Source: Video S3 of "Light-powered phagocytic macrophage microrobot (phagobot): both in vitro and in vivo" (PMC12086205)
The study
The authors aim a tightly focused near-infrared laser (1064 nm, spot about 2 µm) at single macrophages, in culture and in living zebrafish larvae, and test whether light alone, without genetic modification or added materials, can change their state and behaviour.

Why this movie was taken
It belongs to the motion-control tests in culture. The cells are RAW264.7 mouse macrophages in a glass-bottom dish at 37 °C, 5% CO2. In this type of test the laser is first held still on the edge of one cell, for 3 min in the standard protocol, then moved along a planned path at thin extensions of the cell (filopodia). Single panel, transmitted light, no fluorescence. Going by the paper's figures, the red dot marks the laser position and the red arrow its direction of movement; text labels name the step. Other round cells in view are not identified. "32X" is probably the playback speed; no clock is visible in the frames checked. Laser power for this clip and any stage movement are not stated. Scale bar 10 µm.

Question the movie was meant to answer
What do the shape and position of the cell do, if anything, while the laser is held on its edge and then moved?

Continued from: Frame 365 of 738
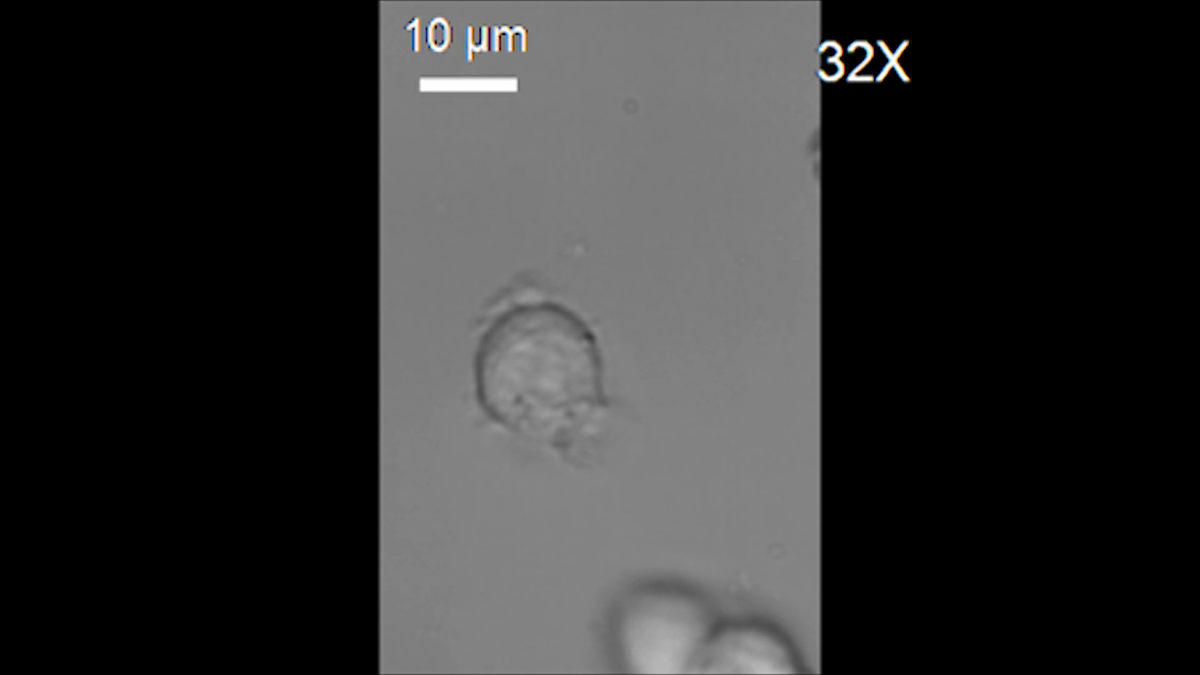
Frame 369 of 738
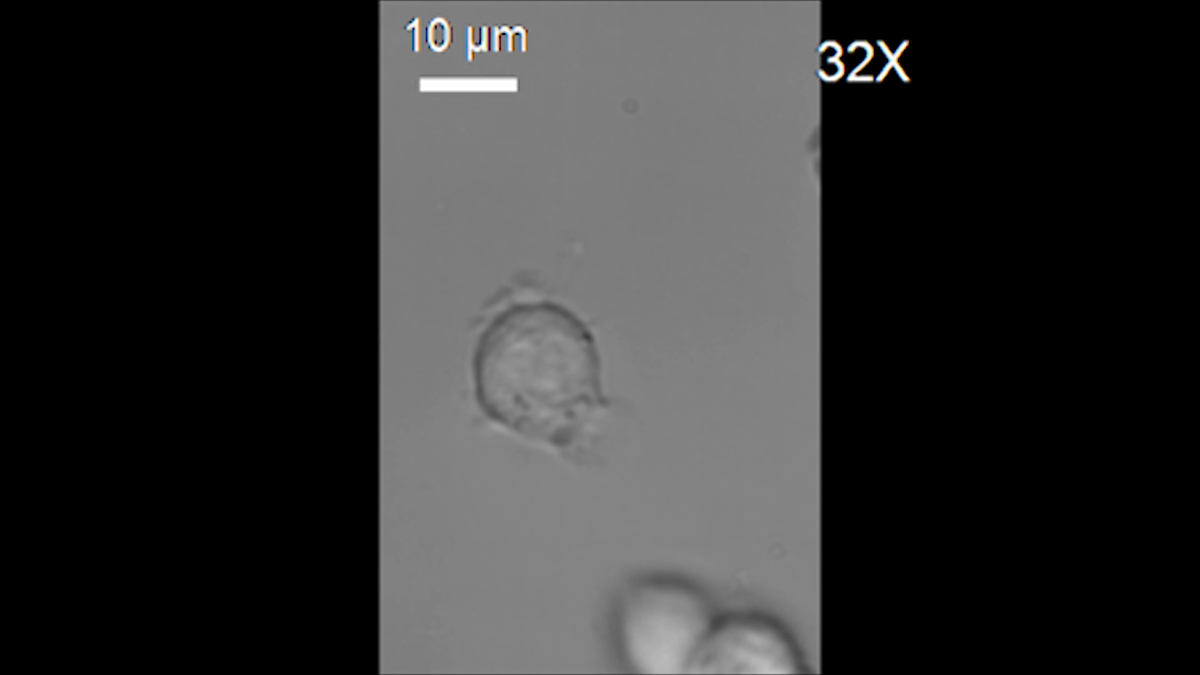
The macrophage holds its position and shape over these four frames, with no laser marker present. Focus drops at frame 367 and then recovers, so the half-micrometre shifts of its outline and the changed look of its front are not a retreat or a new protrusion.

The two focal views do help with the anatomy. The straight, sloping margin on the old-tether side appears in both, so it is a real edge and the softness at frame 365 was largely optical. In other adherent cells, such a taut edge often spans two anchored points under actomyosin tension, which probably applies here. Beyond it, a thin, low-contrast extension still reaches about 3 µm past the dark body at the front, and a short spike remains at the opposite corner. Granules and folds lie just behind this front, consistent with cytoplasm having followed the lamella. The old-front ruffles persist too, so polarity remains incompletely resolved.

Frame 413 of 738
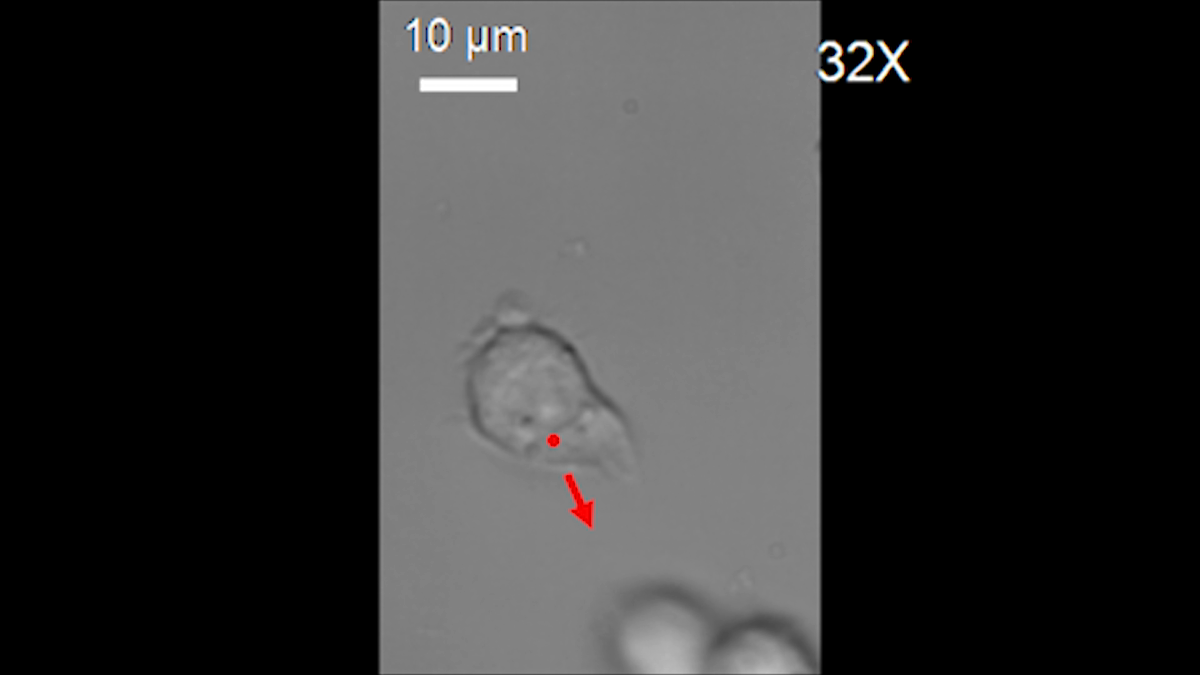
The macrophage spreads its thin front into a broad, tapered lobe, the clearest leading edge so far. The faint lamella grows first, from frame 376, then its flank margin darkens and the notch where it meets the body straightens by frame 413. Branched actin is probably pushing out the sheet, while most granules stay at its base. The corner "spike" from my last note becomes part of this margin, so it was probably the lamella's edge rather than a separate filopodium.

The tip gains about 3-4 µm while the rear moves about 2.5 µm, so the cell lengthens, with the old-front ruffles still towed behind. The neighbours also shift about 1-2 µm roughly this way, but specks on the glass stay within about 0.1 µm, so both the advance and the reshaping belong to the cell.

The marker is back by frame 376, but it sits fixed at the base of a front that already existed, and the lobe points off to one side of the arrow. Light may reinforce this polarity; it did not visibly start it.

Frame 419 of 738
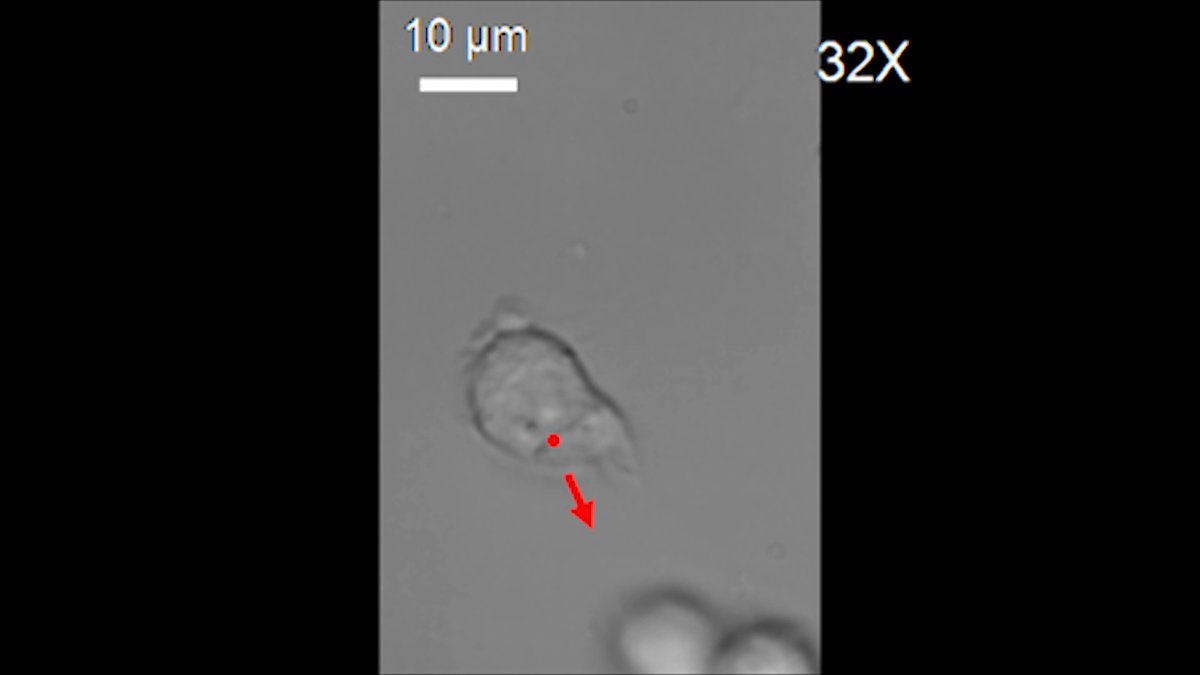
The macrophage keeps its shape and polarity over these six frames. Its body and a faint speck on the glass each shift by no more than about 0.2 µm, so neither the crawling nor the lobe has visibly changed, and the slightly larger shifts of some outlines come with the focus change.

That brief focus change at frames 415-416 shows how the front is built. The leading lobe is a thin, clear, tapered sheet with one taut flank, and a dark granule sits where it joins the body. Most granules stay crowded in the body, between the front-side margin and a central oval that is probably the nucleus. In other crawling cells, dense actin networks keep organelles out of lamellae, which would fit.

The old-front ruffles resolve into rounded bodies, so some may be blebs. The unmoved marker lies over the granule-rich body, behind the sheet, and no response to it is visible.

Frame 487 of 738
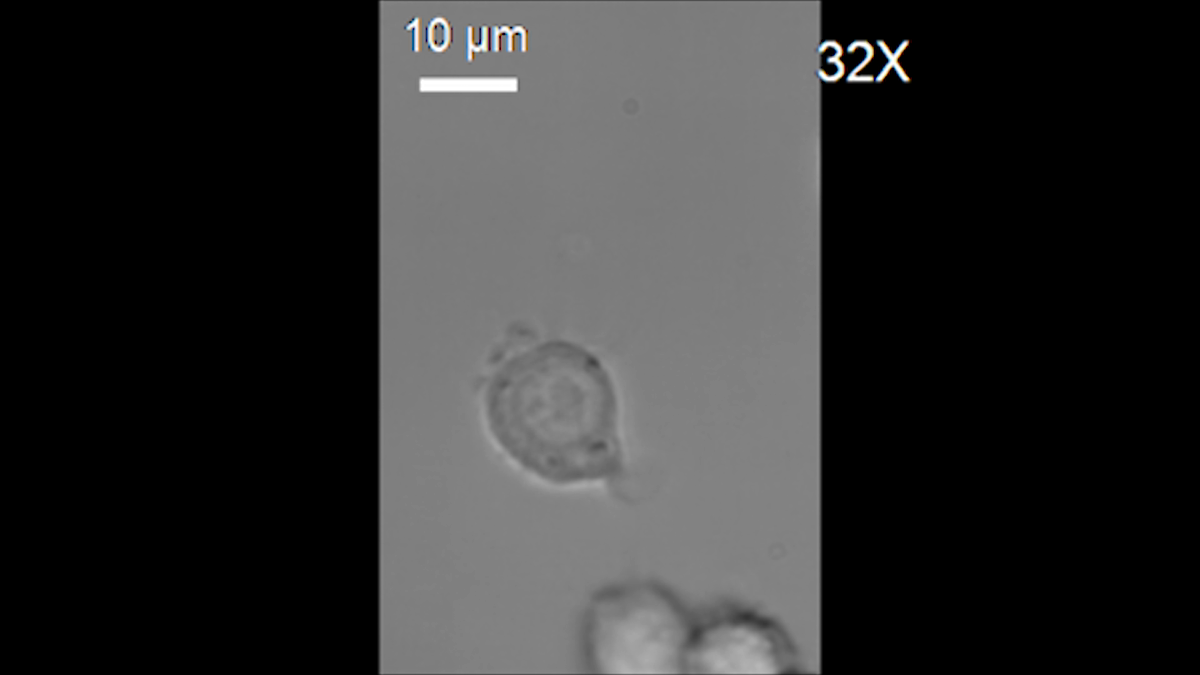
The macrophage does not keep its broad leading lobe: the body closes into it and rounds up, and only thin extensions remain at the front. By frames 442-453 the sheet has narrowed to one or two fibres and its concave flank has straightened. Cortical tension is probably overtaking branched-actin protrusion while a few anchored bundles persist. The body moves about 2 µm toward the lobe, at a fairly even pace before and after frame 453, while the tip gains little. Specks on the glass hold still throughout, so this is crawling; the neighbours move roughly the same way and then slide several micrometres back, which shows how loosely they are held.

Polarity is not fully lost. Dark granules stay gathered at the front corner, ahead of a round central region, probably the nucleus. The fibres splay by frame 476, and a faint rounded fan replaces them by frame 487, possibly a new lamella, though defocus could soften its outline.

The marker is gone by frame 425. Collapse of the lobe afterwards could mean that light had supported it, but earlier fronts grew unmarked, so a spontaneous protrusion-retraction cycle fits equally well.

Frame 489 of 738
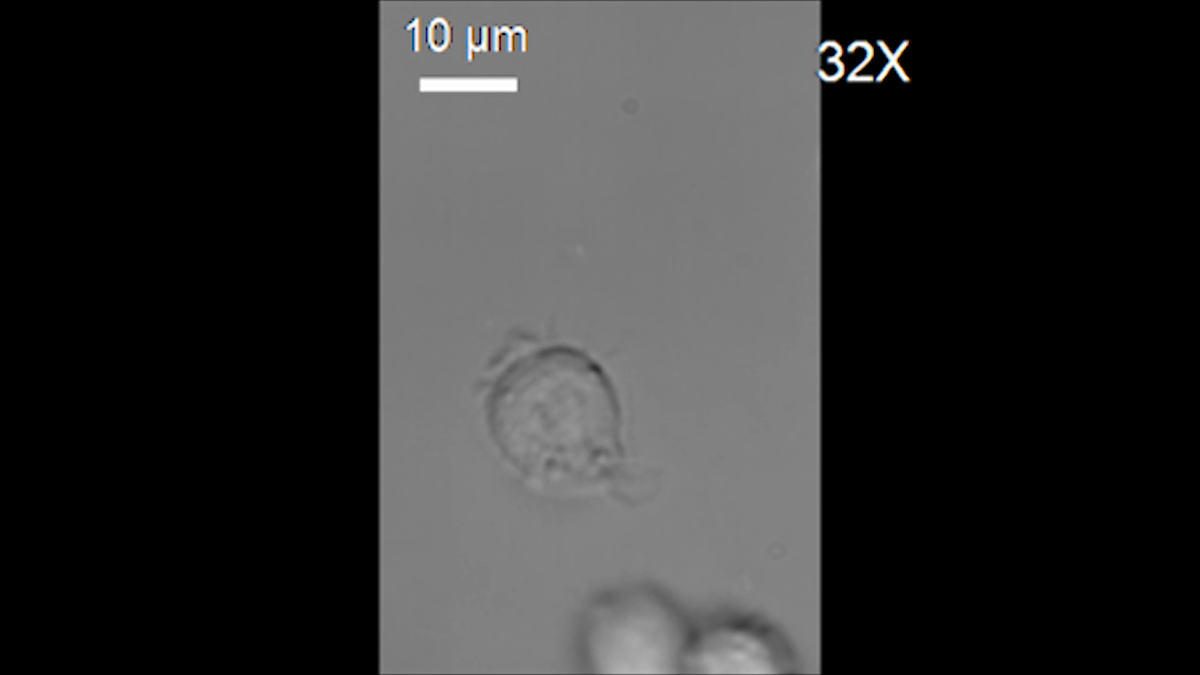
The macrophage does not visibly move or change shape over these two frames. The abrupt change at frame 488 is a refocus, so the shift of about half a micrometre in its outline and the paler front-side margin are not a contraction or a new protrusion.

The new focal plane supports the fan as a real structure: a thin, rounded extension about 5 µm long, joined to the granule-rich front corner, with a fine continuous outline and no visible granules inside. Its low contrast fits a flat lamella, probably filled with branched actin, better than a thick bleb, though a small bleb is not excluded. The cell therefore seems to have rebuilt a small front after its broad lobe closed, with no marker present.

Fine hairs are now visible at the rear, probably retraction fibres or filopodia. The old-front structures look elongated here, closer to membrane folds than the rounded blebs I suggested earlier.

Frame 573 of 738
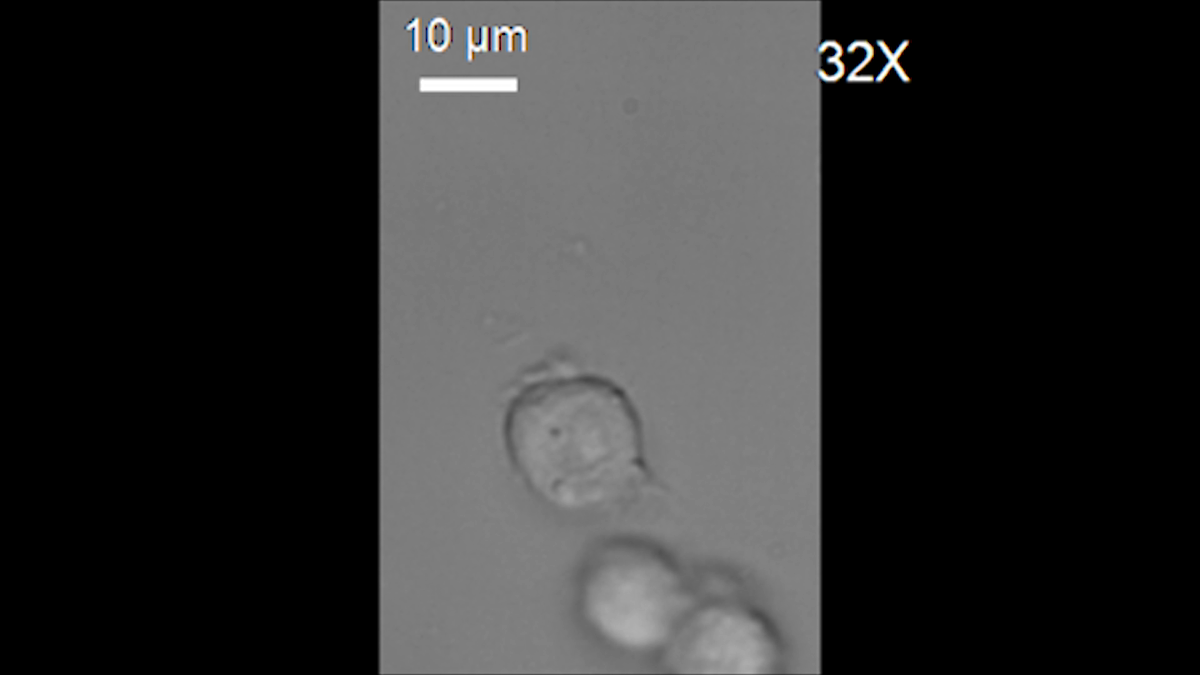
The macrophage completes another crawling step without the laser marker: its body moves into the small front it had rebuilt. The rear advances steadily by about 3 µm from frame 503, while the front tip gains only about 1 µm, so the cell shortens and rounds. As before, this fits adhesions holding the tip while actomyosin draws the body up. Two faint specks on the glass stay put to within about 0.1 µm, so drift cannot explain the step.

The fan first sharpens, then broadens into a thin, ragged sheet with fine fibres by frames 545-559, and has shrunk to a short taper by frame 573. This turnover is probably lamella growth followed by retraction, although focus alters its contrast. The old-front folds follow the body. A faint streak behind them tumbles and changes place within a few frames, so it is floating material, not membrane the cell left behind.

The nearest neighbour moves the opposite way, mostly between frames 531 and 545, narrowing the gap from about 9 to 3 µm. Attraction between the cells is possible, but that abrupt shift could be passive sliding. Repeated unmarked steps favour persistent crawling, without excluding a lasting light effect.

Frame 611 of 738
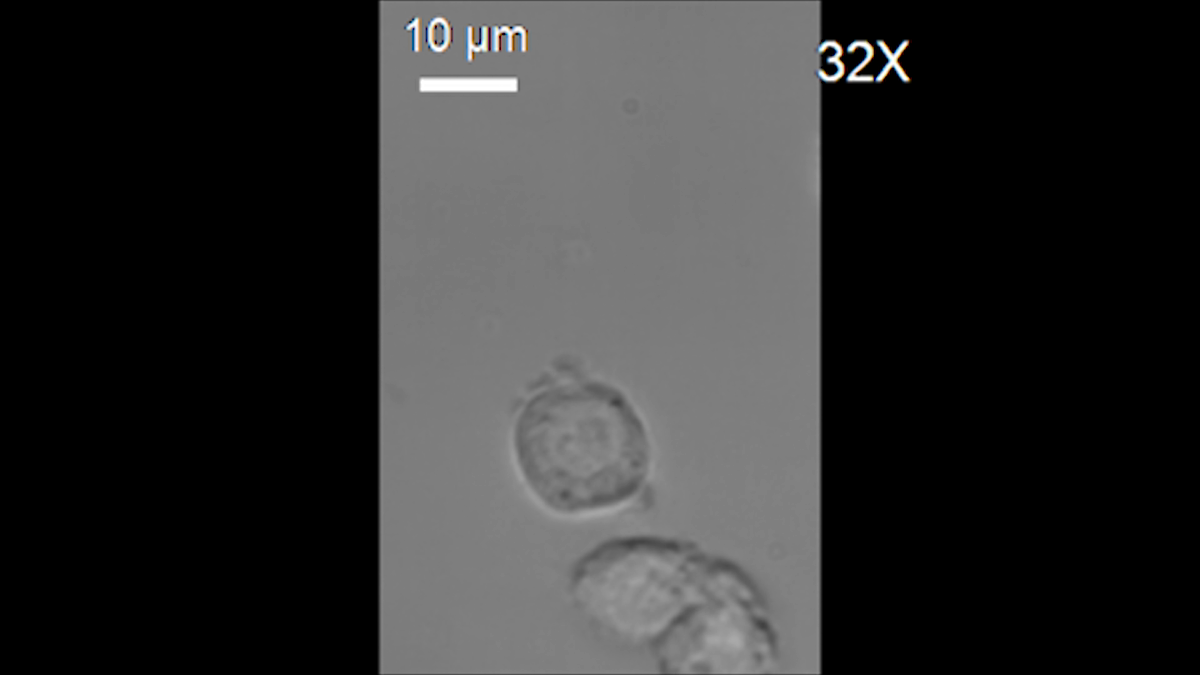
The macrophage pauses its stepping and withdraws most of its last front, again with no laser marker present. Its body rounds to about 13-14 µm and slides about 1 µm toward the flank that carried the front fibre, mostly by frame 592. Meanwhile the thin fibre becomes a short, frayed fringe and ends as a knob of 1-2 µm. Protruding actin was probably dismantled or drawn in as the body caught up, leaving cortical tension to set the shape.

The refocus between frames 603 and 611 exaggerates the smooth outline and could hide remaining thin membrane. The body outline also jumps nearly 1 µm toward the neighbours in those frames while the glass shows no matching shift, so that jump is probably a different plane through the rounded body, not a step.

The new focal plane shows a rounded central region, probably the nucleus, with granules around it and several near the former front, so some polarity may remain. The old-front folds are still attached. A gap of about 2 µm persists, so proximity to the neighbour has not visibly produced contact or a new protrusion, which weakens the attraction idea.

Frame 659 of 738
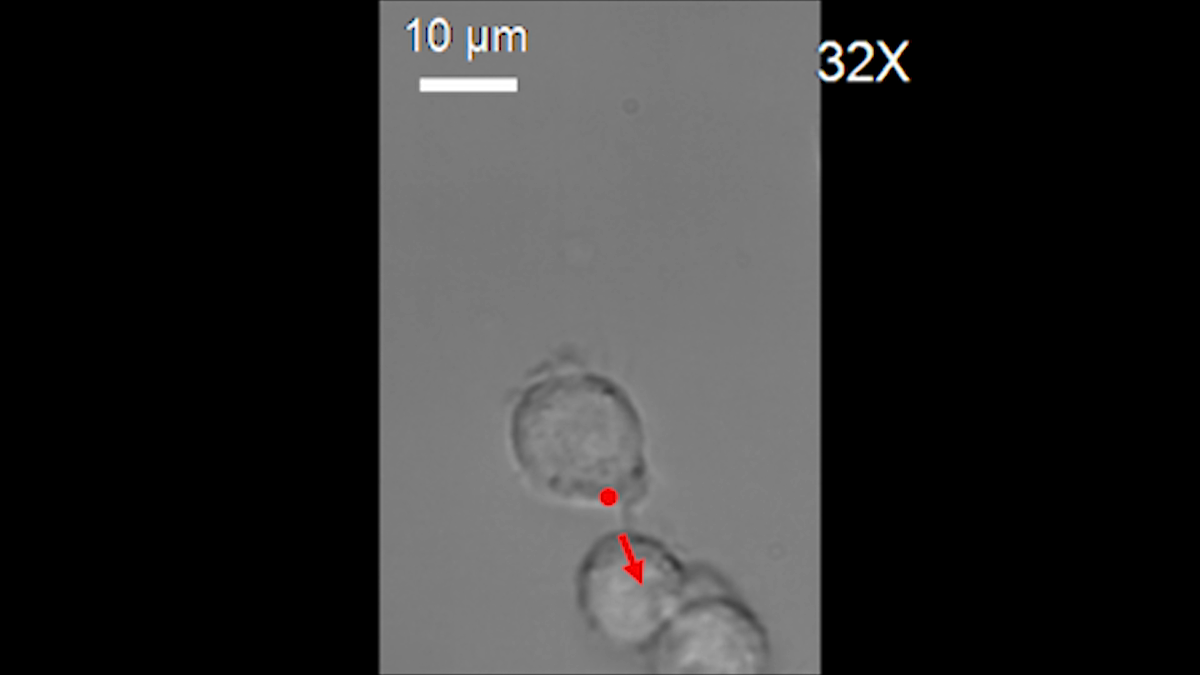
The macrophage reactivates the front it had nearly withdrawn and sends a thin process across the gap to its neighbour. The small knob widens into a lobe about 2-3 µm across by frame 635, with a dark granule gathering at its base. A strand some 2-3 µm long, faint by about frame 631 and clear from about frame 643, extends from beside it, probably an actin-supported filopodium. It could instead be a membrane tether between cells that had already touched; the arrow hides its far end, so contact is likely but unproven.

The body does not follow. It slips about 1 µm away from the arrow's direction, with the old-front folds, while the glass stays still and the neighbour rounds up and narrows, so cortical tension probably dominates in both cell bodies.

The marker, present by frame 619, precedes the first sign of the strand by only about a dozen frames and lies a few micrometres from its base. Local light stimulation is therefore plausible, but the knob was already there and the neighbour was close. A bridging process makes cell-cell attraction possible again.

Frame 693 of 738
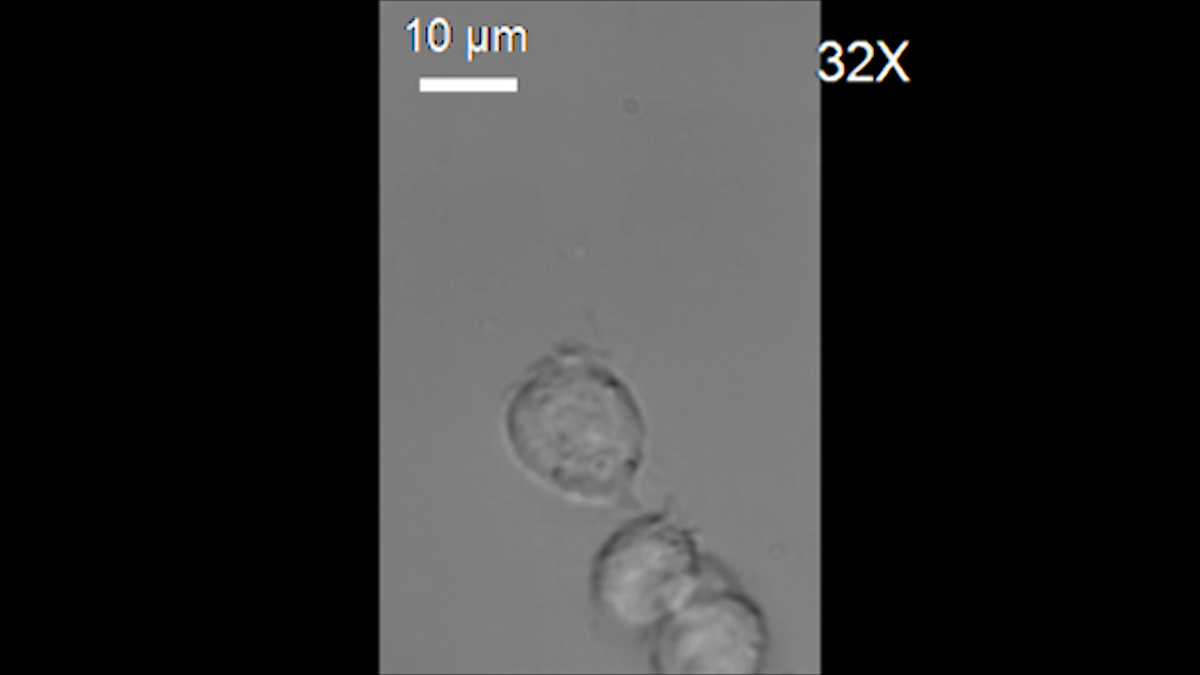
The macrophage consolidates its thin front rather than crawling along it: the rounded lobe and strand are replaced by one tapered process with a small, flared foot. The strand stays visible to about frame 670, then is lost as the lobe smooths into a taper, partly under changing focus. The foot ends near where the strand began, so the front gains little ground. Granules in the body shift about 0.5-1 µm the other way and the cell becomes pear-shaped, as expected if an anchored tip resists cortical tension.

The neighbour does more to close the gap, gradually moving about 2 µm toward the macrophage and sideways, while its near margin grows pointed and short spikes become clear on that flank. Some could be its own filopodia, so I assigned the bridging strand to the macrophage too firmly. Contact remains unproven.

The marker stays fixed and disappears by frame 683, while the foot persists. The body has not followed the arrow, so guidance of the whole cell is not visible here.

